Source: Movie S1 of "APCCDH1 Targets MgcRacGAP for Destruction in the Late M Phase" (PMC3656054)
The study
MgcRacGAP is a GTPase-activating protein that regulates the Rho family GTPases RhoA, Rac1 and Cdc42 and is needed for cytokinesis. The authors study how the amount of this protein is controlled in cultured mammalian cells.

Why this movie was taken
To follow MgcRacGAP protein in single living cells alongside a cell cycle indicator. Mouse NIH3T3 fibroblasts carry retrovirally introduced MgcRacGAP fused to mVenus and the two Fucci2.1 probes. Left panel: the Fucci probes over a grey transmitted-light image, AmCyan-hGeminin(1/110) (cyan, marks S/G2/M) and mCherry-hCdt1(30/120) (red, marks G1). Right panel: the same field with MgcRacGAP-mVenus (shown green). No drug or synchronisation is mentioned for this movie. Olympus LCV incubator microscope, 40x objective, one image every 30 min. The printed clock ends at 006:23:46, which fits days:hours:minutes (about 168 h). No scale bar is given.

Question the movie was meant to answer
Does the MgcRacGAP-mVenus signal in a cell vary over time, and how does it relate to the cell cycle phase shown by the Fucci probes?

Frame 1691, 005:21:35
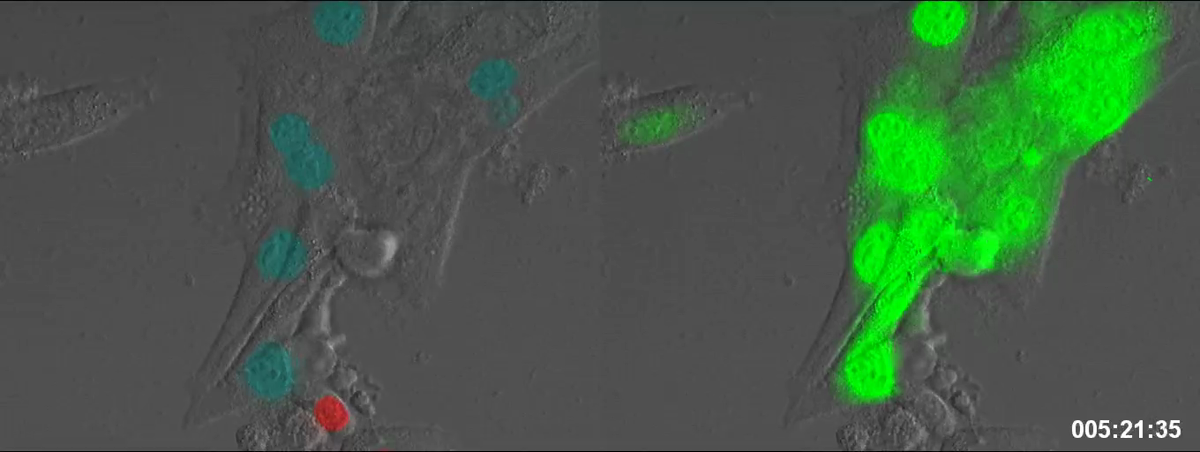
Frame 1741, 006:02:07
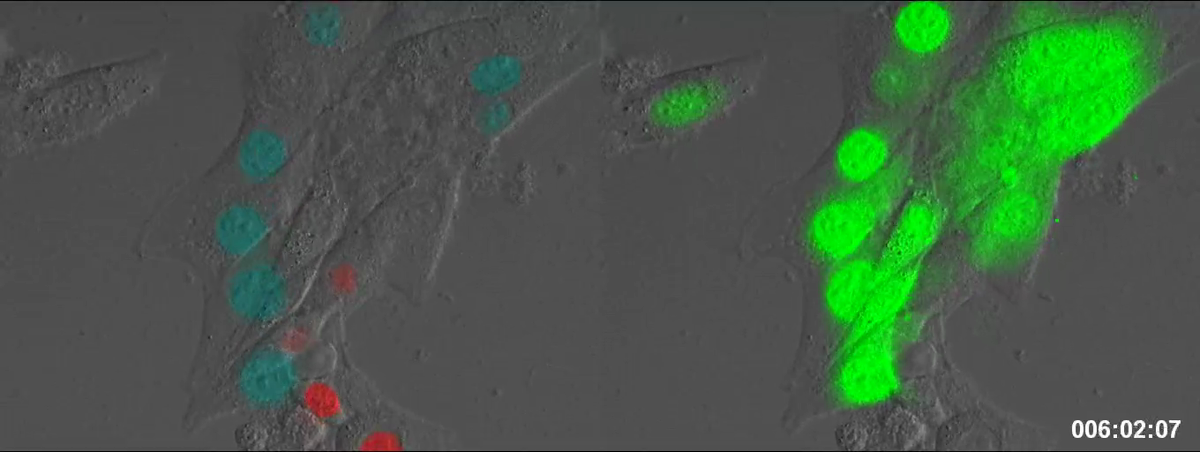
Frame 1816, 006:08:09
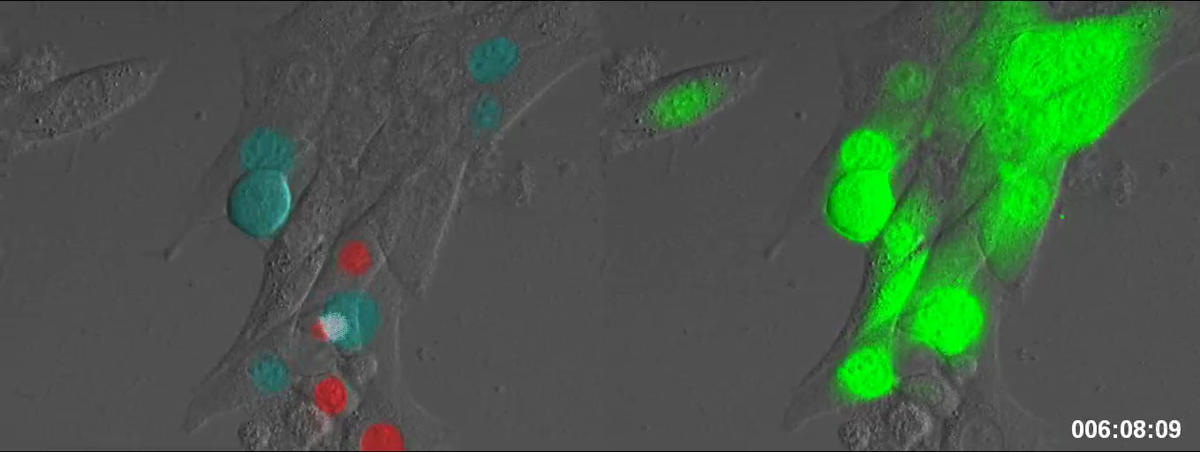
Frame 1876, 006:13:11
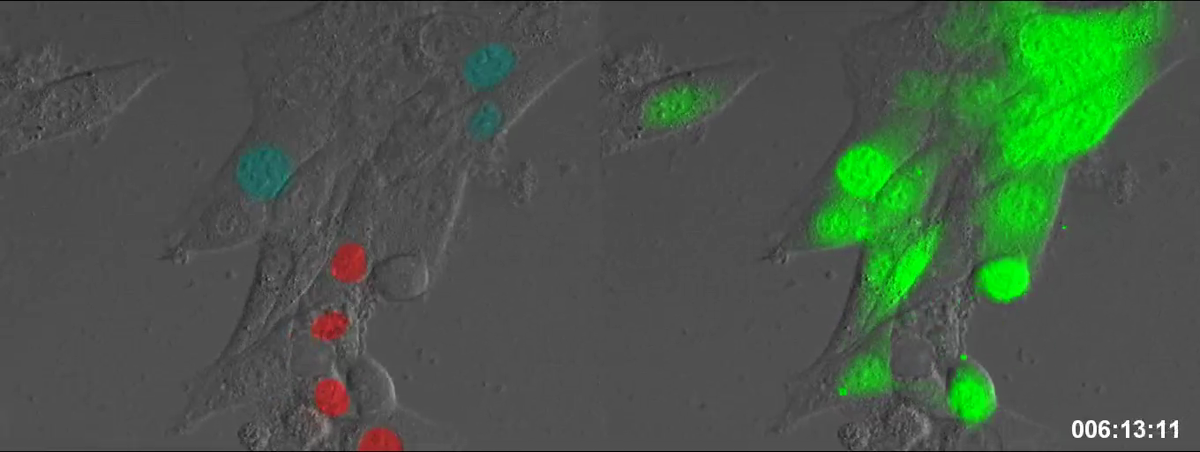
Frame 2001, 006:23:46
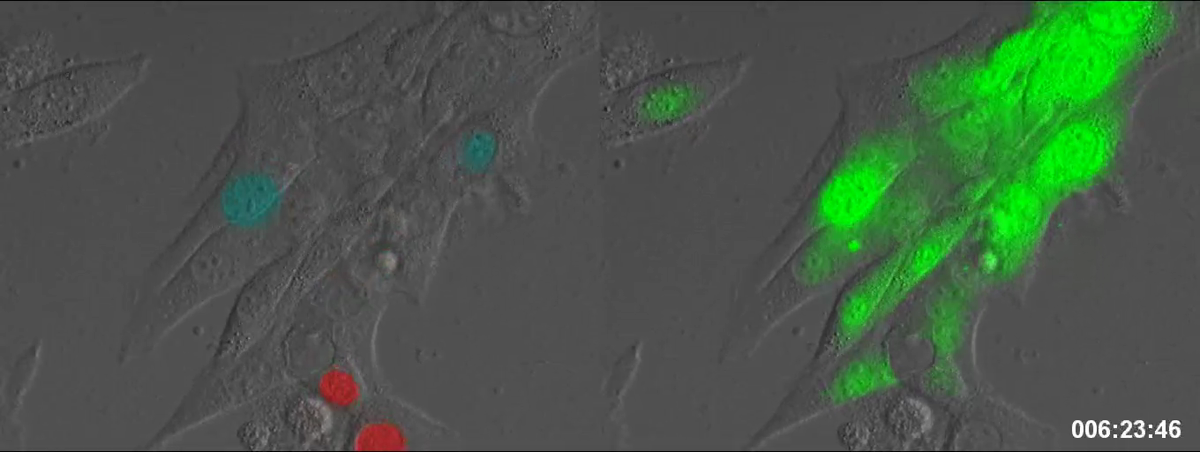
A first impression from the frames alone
Geminin and then MgcRacGAP are lost from an S/G2 cell with no visible mitosis. This nucleus gained geminin around day 4-5 and held it for more than a day. At 006:08:09 it is smaller and dimmer for geminin, by 006:09:10 geminin is almost gone while MgcRacGAP is still bright, and by 006:13:11 MgcRacGAP is much weaker. No rounding is seen. In cells generally, premature APC/C-Cdh1 activation can destroy geminin in G2 and let the cell skip mitosis toward senescence or polyploidy. If that happened here, it is a natural experiment: MgcRacGAP is removed after APC/C activation without division, and it still lags geminin, so midzone or furrow binding would not be needed to explain the lag. The interpretation is inference; the order of loss is seen.

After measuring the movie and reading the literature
Cells lose division proteins in order without dividing
In a week-long movie, three mouse fibroblasts lost geminin without rounding up or dividing, and in two of those three the nuclear MgcRacGAP signal fell one to two hours later.

What is untested comes first: nothing in this movie reports Cdh1, p21, DNA content or chromatin, and both colours are near display saturation. The cause and the exact lag therefore stay open.

What is seen is clear. A dividing cell clears geminin and, according to the source paper, MgcRacGAP through APC/C-Cdh1. The first reader thought one cell lost both without dividing. Every 30-min time point was available. The lowest left geminin-positive nucleus kept geminin about 34.5 h, lost it between 149.5 and 152 h, and dropped MgcRacGAP mainly between 152 and 154 h (median 216 to 112). The cell stayed flat, with no rounding, second nucleus or sister.

Of 23 geminin track ends viewed, 14 end in rounding, 6 are tracking breaks and 3 end by fading in a flat cell. The second of these is cleaner: geminin fell from 55 to 3 between 144.5 and 145.5 h, while MgcRacGAP held its plateau until 146.5 h and then fell from 220 to 20 by 148 h in a round, sharp nucleus. The third lost geminin at about 165 h, but its MgcRacGAP was still saturated when the movie ended. So the full sequence is seen in 2 of 3. Focus and bleaching are excluded, since neighbours keep their signal.

The best reading is exit from S/G2 without mitosis through interphase APC/C-Cdh1 activity. Two of the three cells had long S/G2, against 14.5-23.5 h in seven dividing cells, and all three events are late, which suggests stress or spent medium.

Several measurements pull the other way. The second cell's S/G2 is not clearly long. In the target, local green drifts down while geminin is still fading, and some MgcRacGAP remains, spread through the cell. hCdt1 does not reappear, though many daughters also lack it. A weak-geminin cell faded at 73-80 h with MgcRacGAP still bright; if it is a fourth case, it is neither late nor short in lag. The likeness of the lag to that after mitosis rests on one division viewed closely.

The source paper plots only post-mitotic loss. Fucci cells skipping mitosis after drugs and Cdh1-dependent G2 exit after DNA damage are known. What is left as new is MgcRacGAP falling in two untreated cells: a modest new case of a known kind. Forced G2 exit with and without Cdh1, with unsaturated imaging and a chromatin marker, would decide it.

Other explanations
1. Missed mitosis between time points: under 5%. All 30-min points inspected; dividing cells are round for about 1-1.5 h and leave daughters. A bright green spot by the target from about 152.5 h resembles a midbody remnant, but no sister appears.
2. Focus change: under 5%. Nuclear edges stay sharp, neighbours do not dim, channels fall at different times.
3. Bleaching or global display change: under 3%; neighbours in the same frames keep signal.
4. Nuclear leakage or early death: about 10% for the target (diffuse green afterwards), 5% for the second cell. No cytoplasmic geminin is seen first, and the target is attached 14 h later.
5. Shut-off of reporter synthesis with different half-lives: about 15%. Cyan falling 38 to 3 in 30 min in the second cell argues for active destruction; the slower fade in the target (and the weak-geminin cell) does not.
6. The LAG is a display effect, the brighter green crossing its ceiling later: about 35%; this qualifies the lag, not the loss. In the second cell green holds its plateau at least 1 h after cyan is gone, then falls 220 to 20 in 1.5 h.

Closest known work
Nearest opened: PMC3277280 (passages read; Sakaue-Sawano 2011, sharing authors with the source): etoposide- or Cdk4-inhibitor-treated NMuMG/Fucci2 cells turn from geminin to Cdt1 without division, nuclear envelope breakdown or condensation. Same Fucci behaviour; drug-induced, another line, no MgcRacGAP, and red appears there but not here.
PMC5418196 (passages read): DNA-damaged G2 cells degrade mitotic inducers through APC/C-Cdh1 and become senescent. Same mechanism class; other trigger and markers.
PMC3656054 (opened): MgcRacGAP is an APC/C-Cdh1 substrate; only post-mitotic loss described.
Abstract openings only: PMC10338338 (S/G2 exit when mitogens are absent), PMC3158779 (Ect2 degraded by APC/C-Cdh1 after mitosis), PMC3474755 (emi1 loss and Cdh1-mediated rereplication).
LEFT AS NEW: MgcRacGAP falling in untreated cells that leave S/G2 without mitosis, 2 cells. No paper found reporting that.

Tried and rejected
Missed mitosis, focus loss, bleaching and global display change were rejected. hCdt1 red was abandoned as a test of a G1-like state because many post-mitotic cells here show none. Rates were not fitted because both channels saturate. The green spot beside the target was not accepted as a midbody, since no sister exists. DIC registration of the panels was weak (r = 0.14 at zero offset); overlap of nuclei supports zero offset. The weak-geminin cell near (525,60) at 73-80 h was not followed and is not counted. A few short or edge track ends in a check were not paneled in a check, so the 23-end screen is not complete. The comparison of lag with mitosis rests on one division viewed closely.

